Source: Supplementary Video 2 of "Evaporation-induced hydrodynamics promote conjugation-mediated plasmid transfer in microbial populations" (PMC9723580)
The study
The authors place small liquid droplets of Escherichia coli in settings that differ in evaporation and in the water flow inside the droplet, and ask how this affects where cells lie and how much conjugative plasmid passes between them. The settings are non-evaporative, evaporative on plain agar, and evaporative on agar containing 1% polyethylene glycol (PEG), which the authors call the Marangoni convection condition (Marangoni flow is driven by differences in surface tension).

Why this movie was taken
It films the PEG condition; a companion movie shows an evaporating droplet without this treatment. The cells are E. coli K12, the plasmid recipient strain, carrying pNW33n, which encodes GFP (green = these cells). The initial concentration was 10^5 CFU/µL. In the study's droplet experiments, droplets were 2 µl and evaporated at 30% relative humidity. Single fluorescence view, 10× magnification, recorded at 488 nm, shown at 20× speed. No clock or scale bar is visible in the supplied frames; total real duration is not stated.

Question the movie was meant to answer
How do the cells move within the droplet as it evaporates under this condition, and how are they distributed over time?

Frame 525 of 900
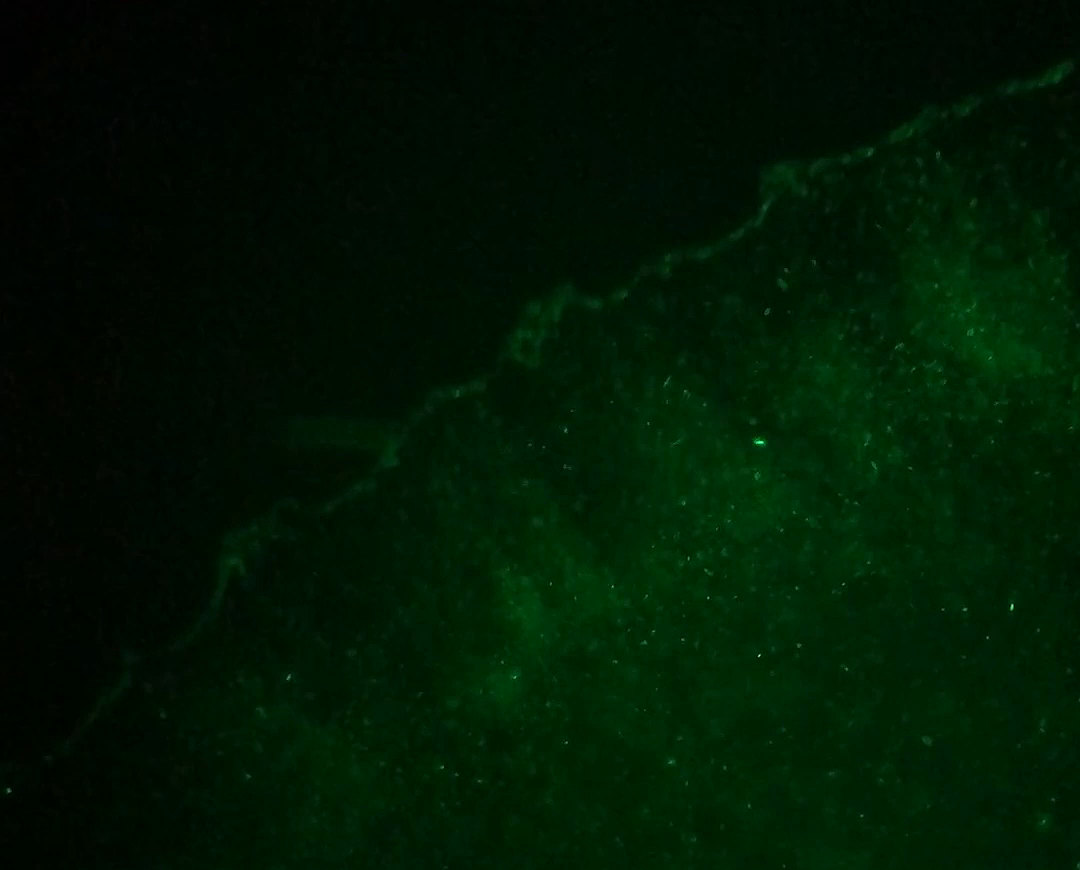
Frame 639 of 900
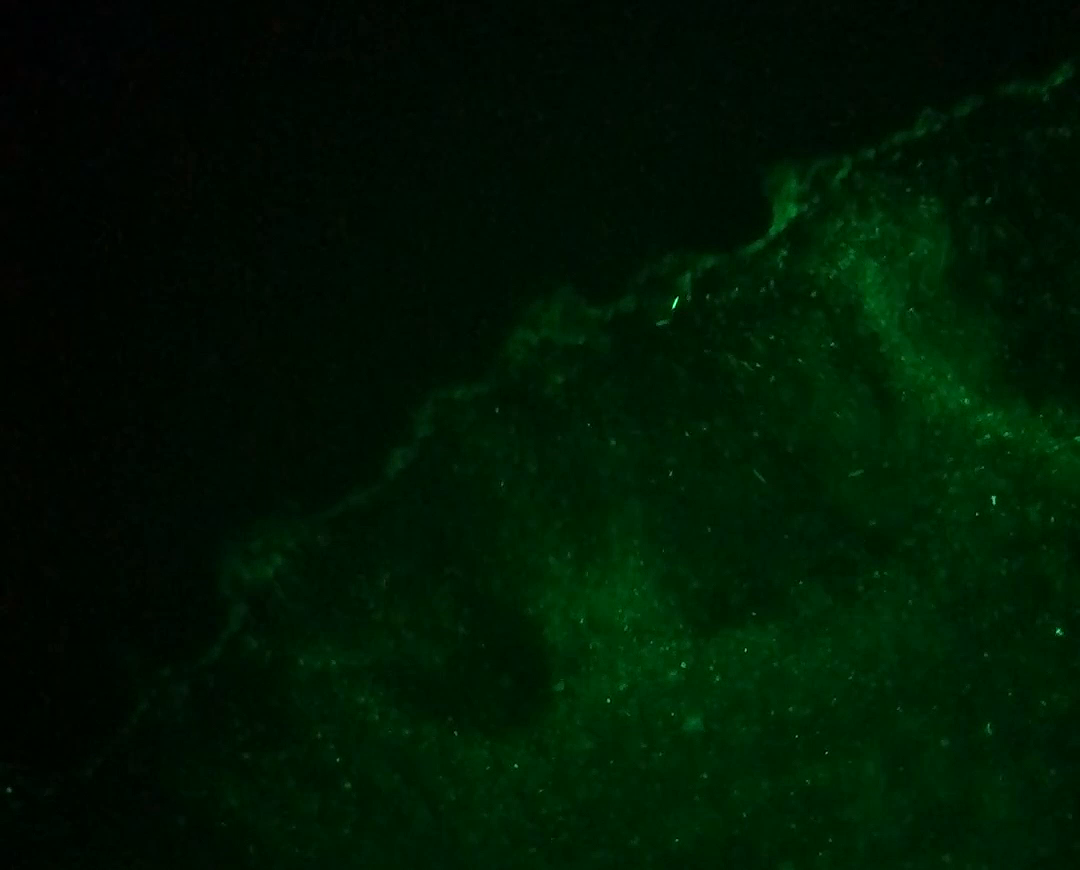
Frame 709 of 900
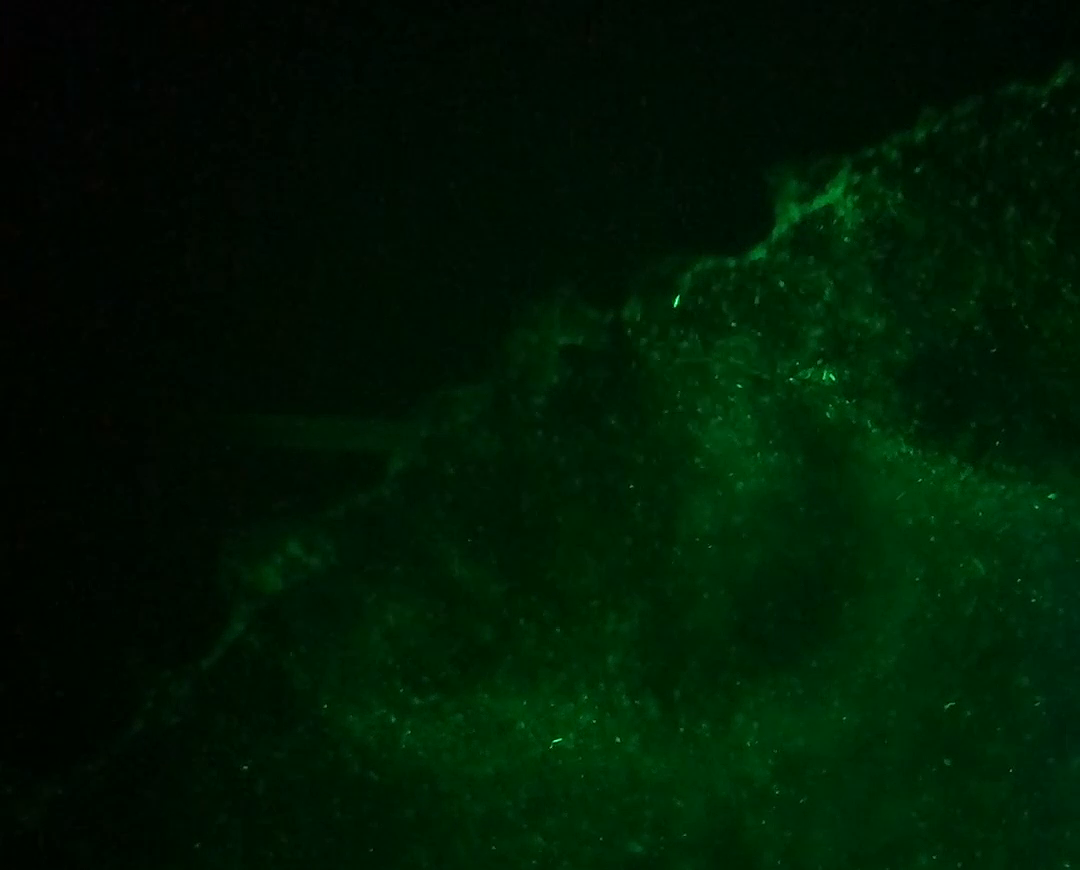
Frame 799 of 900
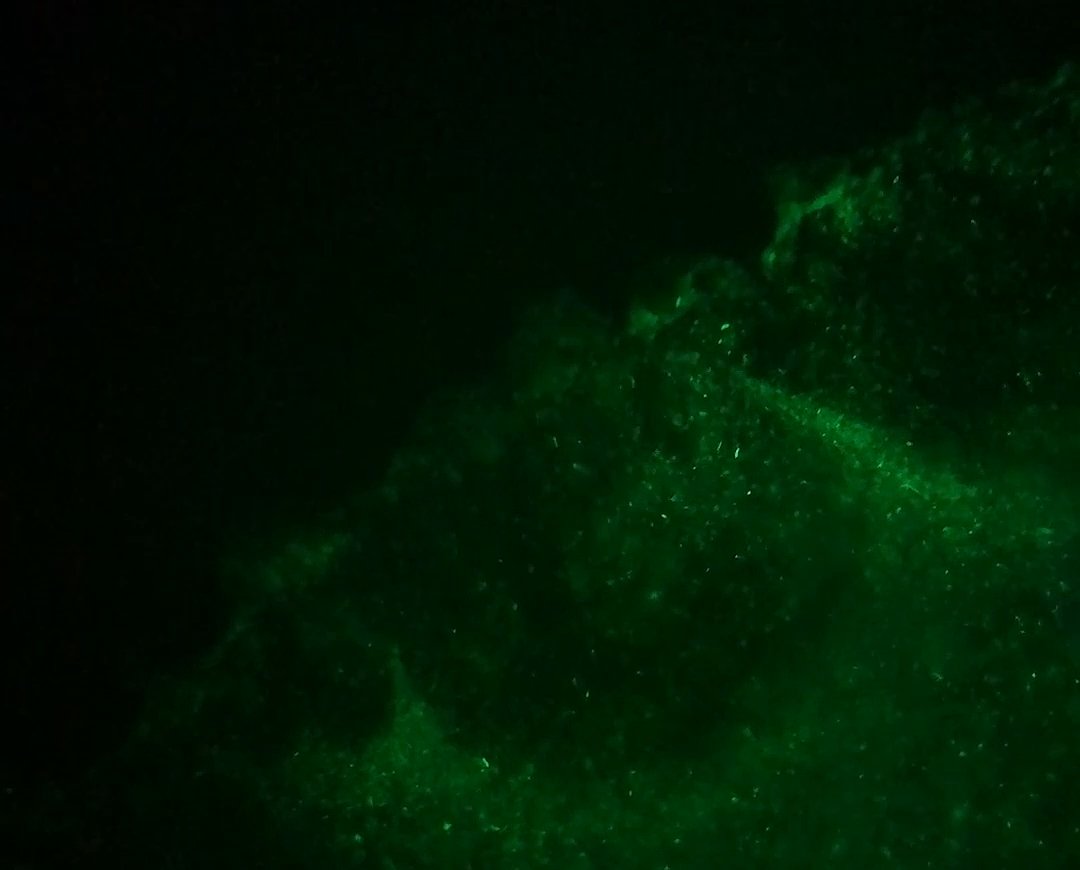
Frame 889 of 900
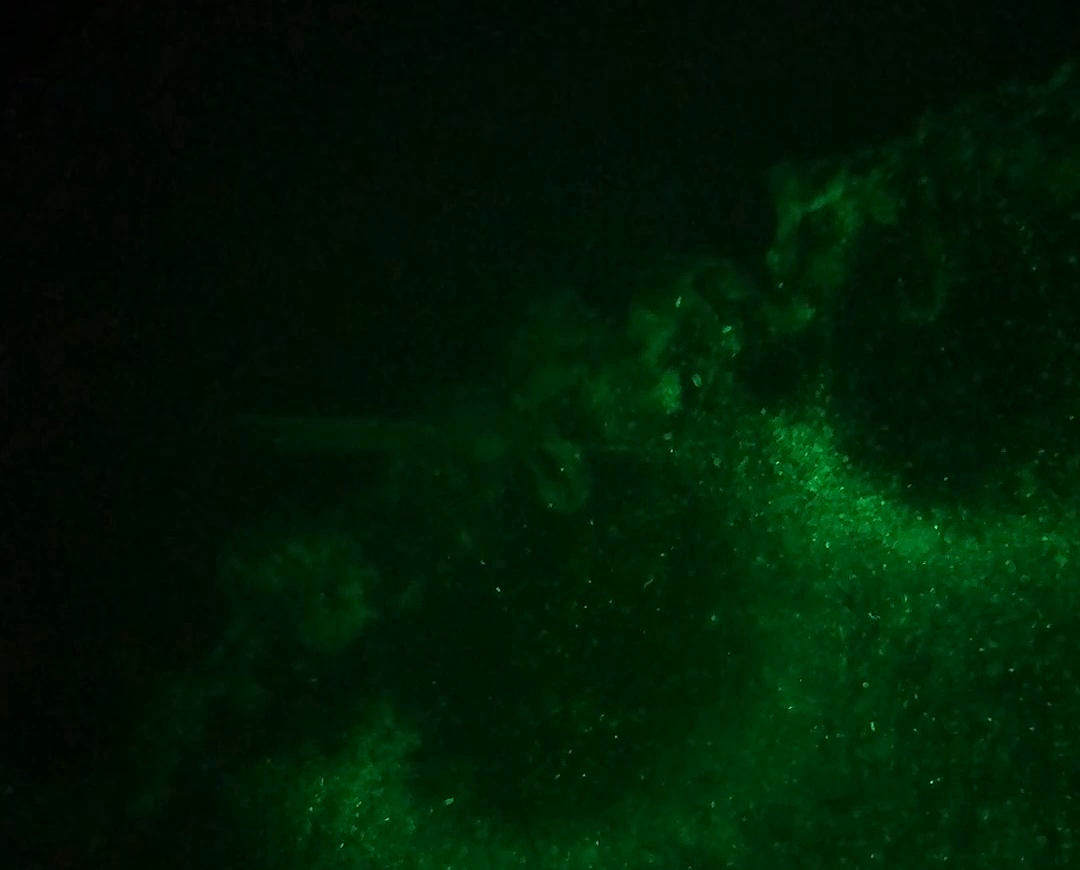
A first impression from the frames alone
Margin material behaves like a flexible sheet or strand, buckling, arching and looping. Frames: the receding edge leaves continuous strands that fold (from about 514). The strand beside the lodged clump bows into an arch (745-796), and a thin hairpin-like loop appears inside the margin by 873-899 and keeps its form. Loose cells would be expected to scatter instead of keeping continuous loops. Inference: cells may be held in a skin of PEG-rich or gelled liquid, extracellular matrix, released DNA, or PEG-driven depletion aggregates; a liquid-liquid boundary or a wrinkled drying film could give similar outlines. Cells embedded together could keep contacts longer than those in the moving walls.

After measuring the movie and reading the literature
Drying-drop rim of bacteria moves joined, then tears
In one filmed droplet of E. coli drying with PEG, the thin rim of cells was drawn inward between points that stayed stuck and snapped at one clear place, and one piece of rim peeled off whole in the companion movie, so the rim partly holds together; the reported "buckling" was mainly pulling and one tear, and the late "hairpin" formed in place rather than by folding.

What was not tested comes first: the liquid surface was not imaged and nothing was stained, so neither the force on the rim nor what binds it is known. All counts come from one droplet, with one companion.

The first reader saw the rim behave like a flexible sheet. It is partly joined, but two of the three described motions are something else. From frame 1 a thin bright line of cells marks the edge. After about frame 300 the edge recedes unevenly: 2 humps moved 4 and 7 px by frame 545, 3 stations between them 31-42 px, and the contour was 18% longer by frame 665. Its bright and dim spots matched the moved rim better than the old place in 19 of 20 tests, but beat mismatched positions in only 12; 6 of the 8 failures lie in the two most stretched spans. There, cells may rearrange or be replaced.

Beside the lodged clump a bridge of cells vanished between frames 749 and 751. The bead at its end moved 5.7 px in that step, against at most 1.3 px in 41 others, while the clump, the arch and distant rim moved 0-1 px. Tension let go is one reading. Against it, only one of the two ends jumped, and a slip of the liquid edge could have dragged the bead. A census of the rim found 4 sudden losses: this lasting break, one gap refilled within 16 frames, and two shifts at one site. So tearing was clear once, not general.

The arch already had its shape at 701 and was merely left free by the break. The hairpin is a real line, but its shape is absent to 857 and settles from about 881, with no earlier strand folding into it. An advancing front at the dark pocket explains it better.

In the companion movie the rim stays smooth, yet one piece peels off and drifts about 360 px as a flake. This suggests PEG is not essential, although the Methods mention 1% PEG for microscopy cells without separating treatments. Washing weakens a matrix explanation without excluding it.

The paper calls the plain-agar rim a "biofilm-like mass" and describes none of this; Fig. S1B prints a PEG edge with gaps and hooked bands. The nearest work opened shows PEG drops pinning and receding in steps that leave rings; others show rings staying put or breaking up and bead deposits cracking under tension. What remains is one filmed bacterial rim that moved partly joined and tore: a modest new case.

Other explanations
Meniscus slip and re-formation of a loose cell line at each new edge: for, the refilled gap at 323-339, only one end jumping, strict carrying failing in stretched spans; against, carried texture elsewhere and the free flake. About 25% for the snap and the stretched spans. 
Optical outline with no joined material: against, carried texture and the flake that leaves the rim; about 8% for the rim, about 30% for the hairpin. 
Compressive buckling of a skin (first reader): against, contour lengthens between fixed points and the break opens a gap; for, double contours and holes at the humps (487-539) could be small folds. About 10%. 
The following are possible binders, not exclusive. PEG-rich or gelled skin: for, PEG and viscosity rise near a PEG-drop edge (PMC5428518); against, the companion flake if that drop lacked PEG; about 25%. PEG depletion: same objection, about 15%. Matrix, curli, cellulose or DNA: against, cells were washed to remove secretions and drying takes about 270 s in Fig. 1B; surface curli or lysis DNA not excluded; about 20%. 
Liquid-liquid boundary for the hairpin: possible, untested.

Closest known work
Nearest: PMC5428518 (passages opened): PEG droplets with beads on glass, Marangoni vortices, repeated pinning and depinning in 20-50 um steps, viscous PEG-rich edge. Same: PEG, pinning, receding. Different: leaves rings behind; no rim carried or torn in the passages read. 
PMC6289994 (passages opened): at low sugar the particle ring does not move when the line depins; at high sugar the ring structure is broken and dispersed. Different: no joined rim carried inward. 
PMC11389785 (passages opened): tension from pore pressure cracks colloid deposits, which can debond. Same: tensile failure of a drying deposit. Different: pinned line, dense beads, no bacteria. 
PMC10308807 (passages opened): bacteria at droplet edges alter depinning; cites E. coli as sticky particles (Agrawal 2020, not opened). 
PMC9723580: source, opened. 
Abstract openings only: PMC4835725 (quasi-solid surface layer), PMC8954583 (PEG-dextran deposits), PMC9824602 (buckling levitated colloid drops). PMC3644097 could not be opened. 
Left as new: a bacterial contact-line rim filmed moving inward partly joined, with one tear and one detached flake.

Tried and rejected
Unmasked whole-edge roughness failed because of the streak and frame limits. All-window pattern correlation did not separate carried from fixed, so moving spans were tested. A brightest-pixel bead tracker over frames 699-799 was spoiled by one 15 px jump to another spot; replaced by a centroid over 711-795. Tracking of liquid just inside the break failed. Video 1 flake tracking after 785 shifts or merges with other objects and is not used. Seconds and micrometres not derived: no clock or bar. Searches found no paper on a torn bacterial contact-line rim, within open titles and abstracts only.

